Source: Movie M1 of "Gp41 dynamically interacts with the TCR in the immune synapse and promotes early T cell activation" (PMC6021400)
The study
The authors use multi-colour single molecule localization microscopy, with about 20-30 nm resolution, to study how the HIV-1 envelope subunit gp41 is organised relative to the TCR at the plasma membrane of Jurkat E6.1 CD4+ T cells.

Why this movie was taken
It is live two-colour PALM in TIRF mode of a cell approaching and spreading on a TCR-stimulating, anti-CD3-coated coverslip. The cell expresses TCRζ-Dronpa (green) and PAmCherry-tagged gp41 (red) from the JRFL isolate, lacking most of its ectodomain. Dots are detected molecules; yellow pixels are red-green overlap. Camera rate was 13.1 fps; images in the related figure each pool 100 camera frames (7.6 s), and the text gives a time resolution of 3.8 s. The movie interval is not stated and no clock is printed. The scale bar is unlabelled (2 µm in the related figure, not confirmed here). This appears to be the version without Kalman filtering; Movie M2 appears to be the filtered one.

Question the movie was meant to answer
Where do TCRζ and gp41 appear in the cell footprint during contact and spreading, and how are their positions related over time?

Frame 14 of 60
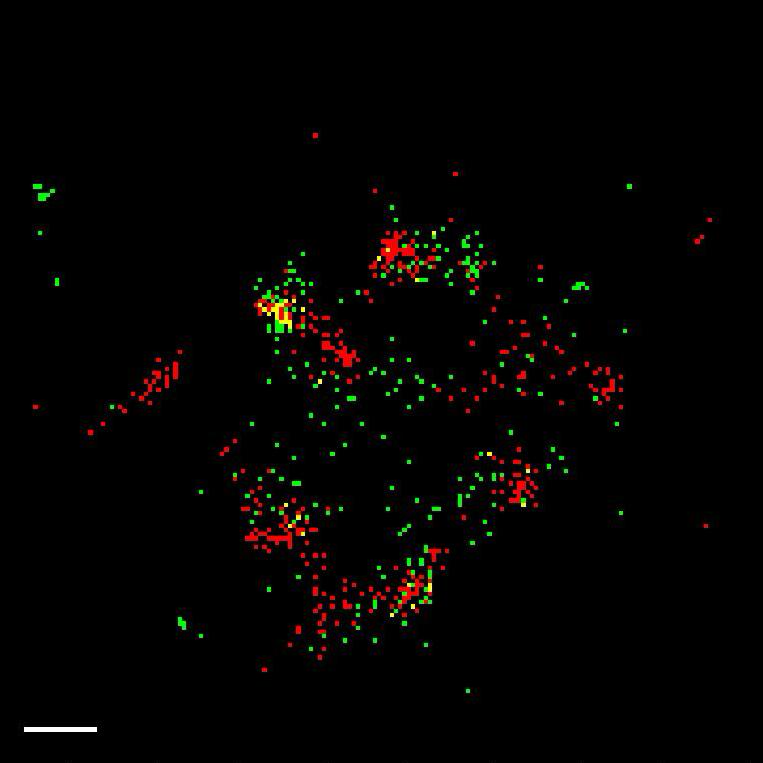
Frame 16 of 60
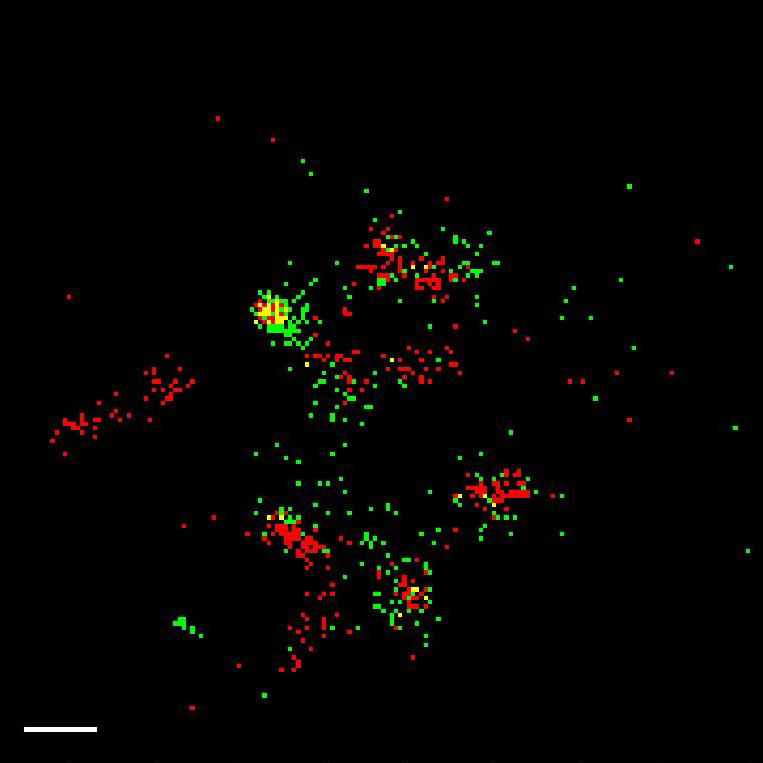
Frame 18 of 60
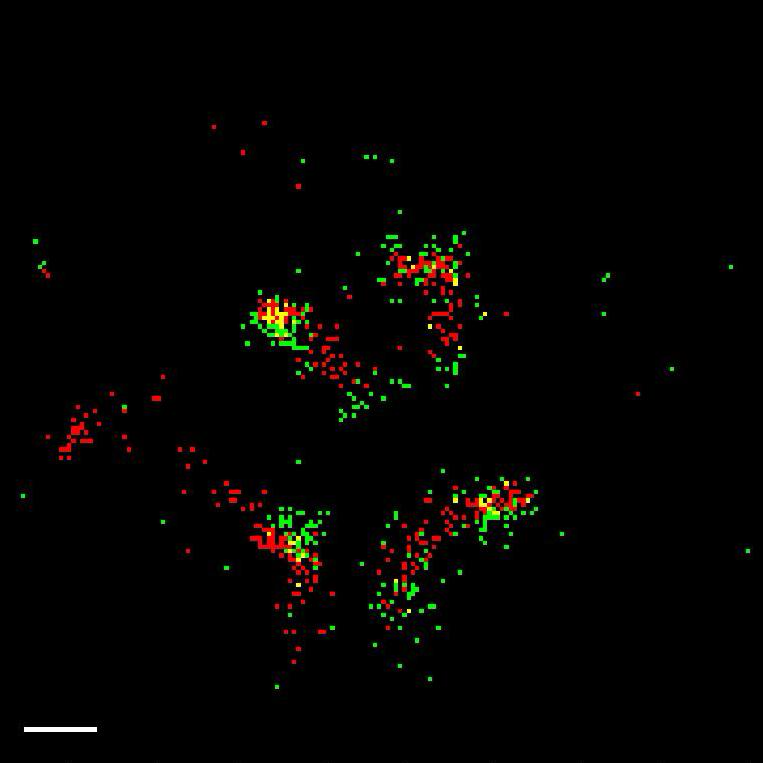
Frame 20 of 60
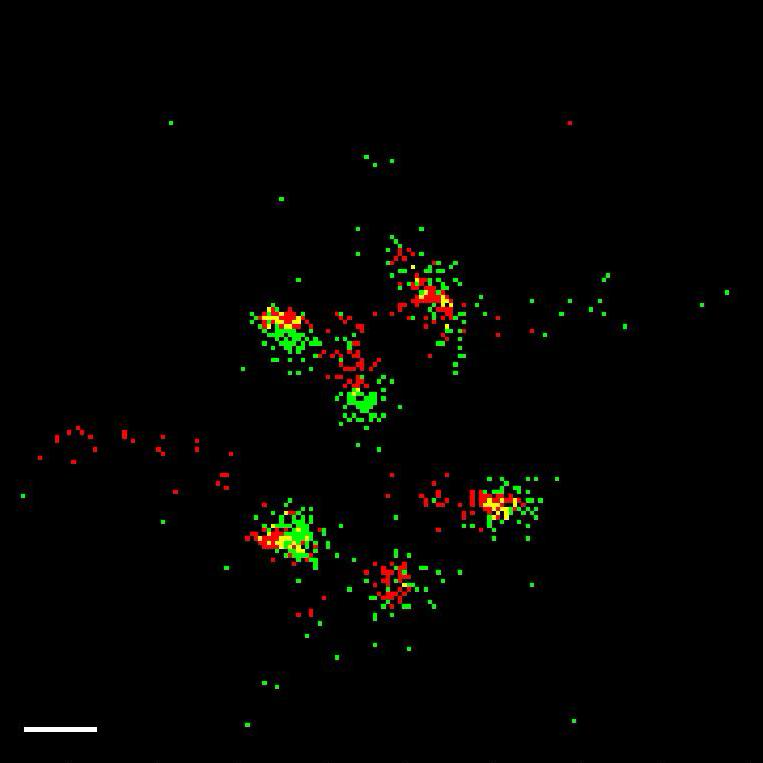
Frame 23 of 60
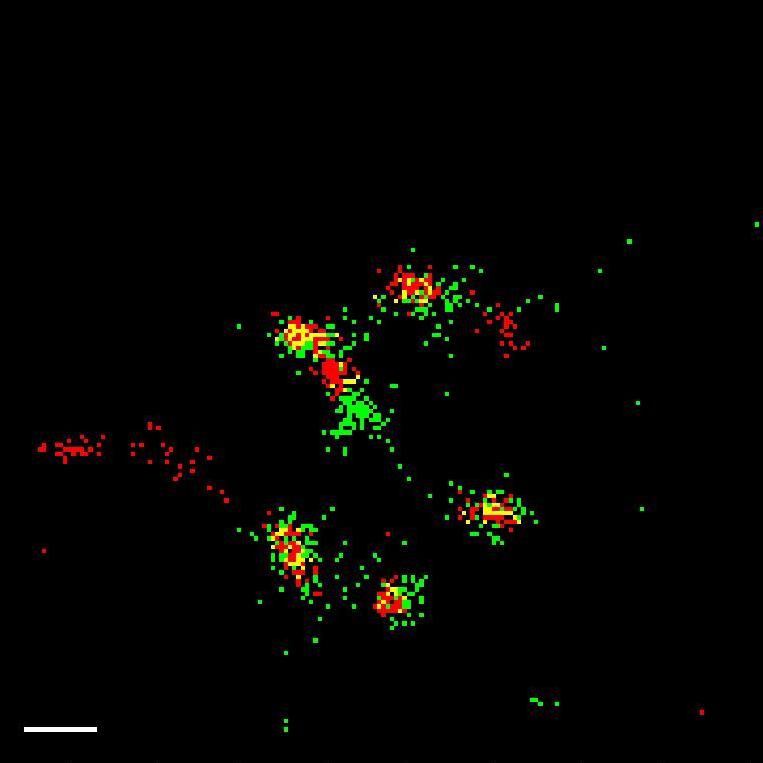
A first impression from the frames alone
The contact ring contracts and re-expands, and TCRζ loading and gp41 overlap peak near its tightest state. Seen: by eye, the spacing between the uppermost and lowest contacts falls by roughly 15% from frames 14-16 to 20-21, then recovers and exceeds its starting value by frames 31-34. The spacing between the contact below the long protrusion and the one across the footprint is smallest around frames 23-26 and is roughly a third wider by 30-31. TCRζ becomes dense in the contacts, and overlap is highest (22-26), in this tight phase. Unmixing and TCRζ decline follow as the ring widens. The notes treat mixing contact by contact and do not describe this shared change. Inference: actomyosin tension or retraction may draw the footholds inward and compact them, mixing the two proteins, and renewed protrusion then separates them. Compaction alone would also raise chance overlap.

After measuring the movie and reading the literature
T cell contact ring tightens, then re-expands
In one T cell settling on a stimulating surface, all five tracked contact points drew inward and then spread out again while T cell receptors built up in them, but the apparent peak in receptor-gp41 overlap largely disappears once dot numbers are equalised.

The test that the idea most needs, ring tension changing mixing in several cells or under myosin inhibition, cannot be run: there is one cell, no actin, myosin or membrane signal, and the second movie is the same cell filtered. The test I could run, overlap at equal dot numbers, went against the claim.

As a Jurkat T cell lands on anti-CD3 it stands on a few discrete footholds. The first reader saw their ring tighten and reopen, with TCRζ loading and gp41 overlap greatest when tightest.

The geometry holds in 1 cell, for 1 event and 5 of 5 tracked contacts. Ring area falls 20% from frame 14 to 22 and rises 63% by frame 31. Bootstrap intervals are separate at three tracker widths, and every contact moves in and then out after translation is removed. M2 gives the same change. Whether contacts slide or reform further in is open, since some single steps are large.

TCRζ loading is real but out of step. Dots in contacts triple from frame 14 to 26 while gp41 there and TCRζ between contacts change little. Loading starts before contraction and peaks as the ring reopens. Photoswitching of Dronpa is not fully excluded.

The overlap peak is mostly density. Uncorrected mixing climbs from 0.72 to 0.87 and returns. With equal counts it is 0.74-0.76 in frames 22-28, against 0.79 at 18 and 0.74 at 34, and the short-range excess over a jitter control is flat. Evidence the other way: uncorrected mixing correlates with ring area in frames 14-36 (rho -0.73), gp41 clusters tighten, and one contact of five, below the protrusion, truly mixes and unmixes with the ring. The contact across stays mixed while the ring expands and three change little. An earlier peak at frames 5-7 and its loss come with almost constant area.

The paper plots a mixing rise and fall in Fig. 2F. Its image series starts by eye near frame 21-22, so the contraction is left out; I found no mention of it. Footprint protrusion and retraction and synaptic tension are well described, and early contacts of this kind are engaged microvilli.

I judge it an ordinary retraction and re-spreading of one cell, coinciding with a TCRζ pulse: a new case of a known kind. What moves the contacts, and whether that affects gp41-TCR mixing, is untested.

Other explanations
1. Ring tension compacts contacts and mixes the proteins (first reader): 0.1. For: synchronous inward motion, tighter gp41 clusters. Against: TCRζ spread hardly changes (5.7 to 5.4), count-matched mixing is no higher in the tight phase, 4 of 5 contacts do not follow. No perturbation available.
2. Overlap follows TCRζ dot number and shared contact outline: 0.65. For: count matching and jitter controls flatten the peak; own green count predicts own mixing in 3 of 5 contacts (rho 0.84, 0.75, 0.54). Against: it does not in the other 2 (0.30, -0.13), and the contact below the protrusion keeps a clear change (1.02 at frame 22 to 0.53 at 34, separate ranges). For the uncorrected measure, my 220-green thinning left some rise (0.71, 0.80, 0.70).
3. Dronpa switching, activation or bleaching as main cause of the TCRζ pulse: 0.2; more for the decline after frame 36. For: the authors report fast fading. Against: green between contacts does not rise with contact green. Laser settings over time are not recorded.
4. Drift, focus or TIRF depth for the ring dip: under 0.1. Drift cannot change spacings; gp41 count in contacts is steady. Membrane tilt or lifting is untested.
5. Contacts dissolve and reform further in, instead of sliding: 0.25. Single steps reach 7.7 and 6.3 dots.

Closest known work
Nearest opened: PMC7049817 (passages): T cell synapses show continual lamellar protrusion and retraction and WASP/myosin II tension. Same kind of motion; there primary cells at mature synapse, without gp41. Left as new: one quantified ring contraction and re-expansion of early contacts in one gp41-expressing Jurkat cell.
PMC6021400 (opened; source): same cell, mixing rise and fall plotted, spreading described; no ring size.
PMC5821895 (opened in part): same method, Jurkat on anti-CD3; early contacts are microvilli tips growing from ~150 nm to ~2 µm over ~40 s. Same contact type; follows CD45, and the parts read describe no shared contraction.
PMC4753286 (opened, passages): review; T lymphocytes on a surface rapidly form protrusions and retractions in lateral waves (citing Döbereiner 2006, not opened), with centripetal traction. No receptor mixing.
PMC12936205 (opened, passages): outward TCR clusters with actin waves in primary T cells, absent in Jurkat; bilayer, cluster level.
PMC5560663, PMC3421155: search abstracts only. PMC3290643: not available.

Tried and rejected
Drift (inward motion remains after removing translation). Rendering artefact (M2 has the dip). Tracker width and sampling noise. Global green activation as sole cause. Area-mixing relation over frames 1-42 (circular-shift fractions 0.11-0.35). My own first reading that a mixing peak survives equalised counts: stricter matching flattened it. Green-only tracking before about frame 12 was not used (too few dots). The mixing measure can see real loss: it falls to 0.47 at frame 11 and 0.48 at 38 at equal counts.

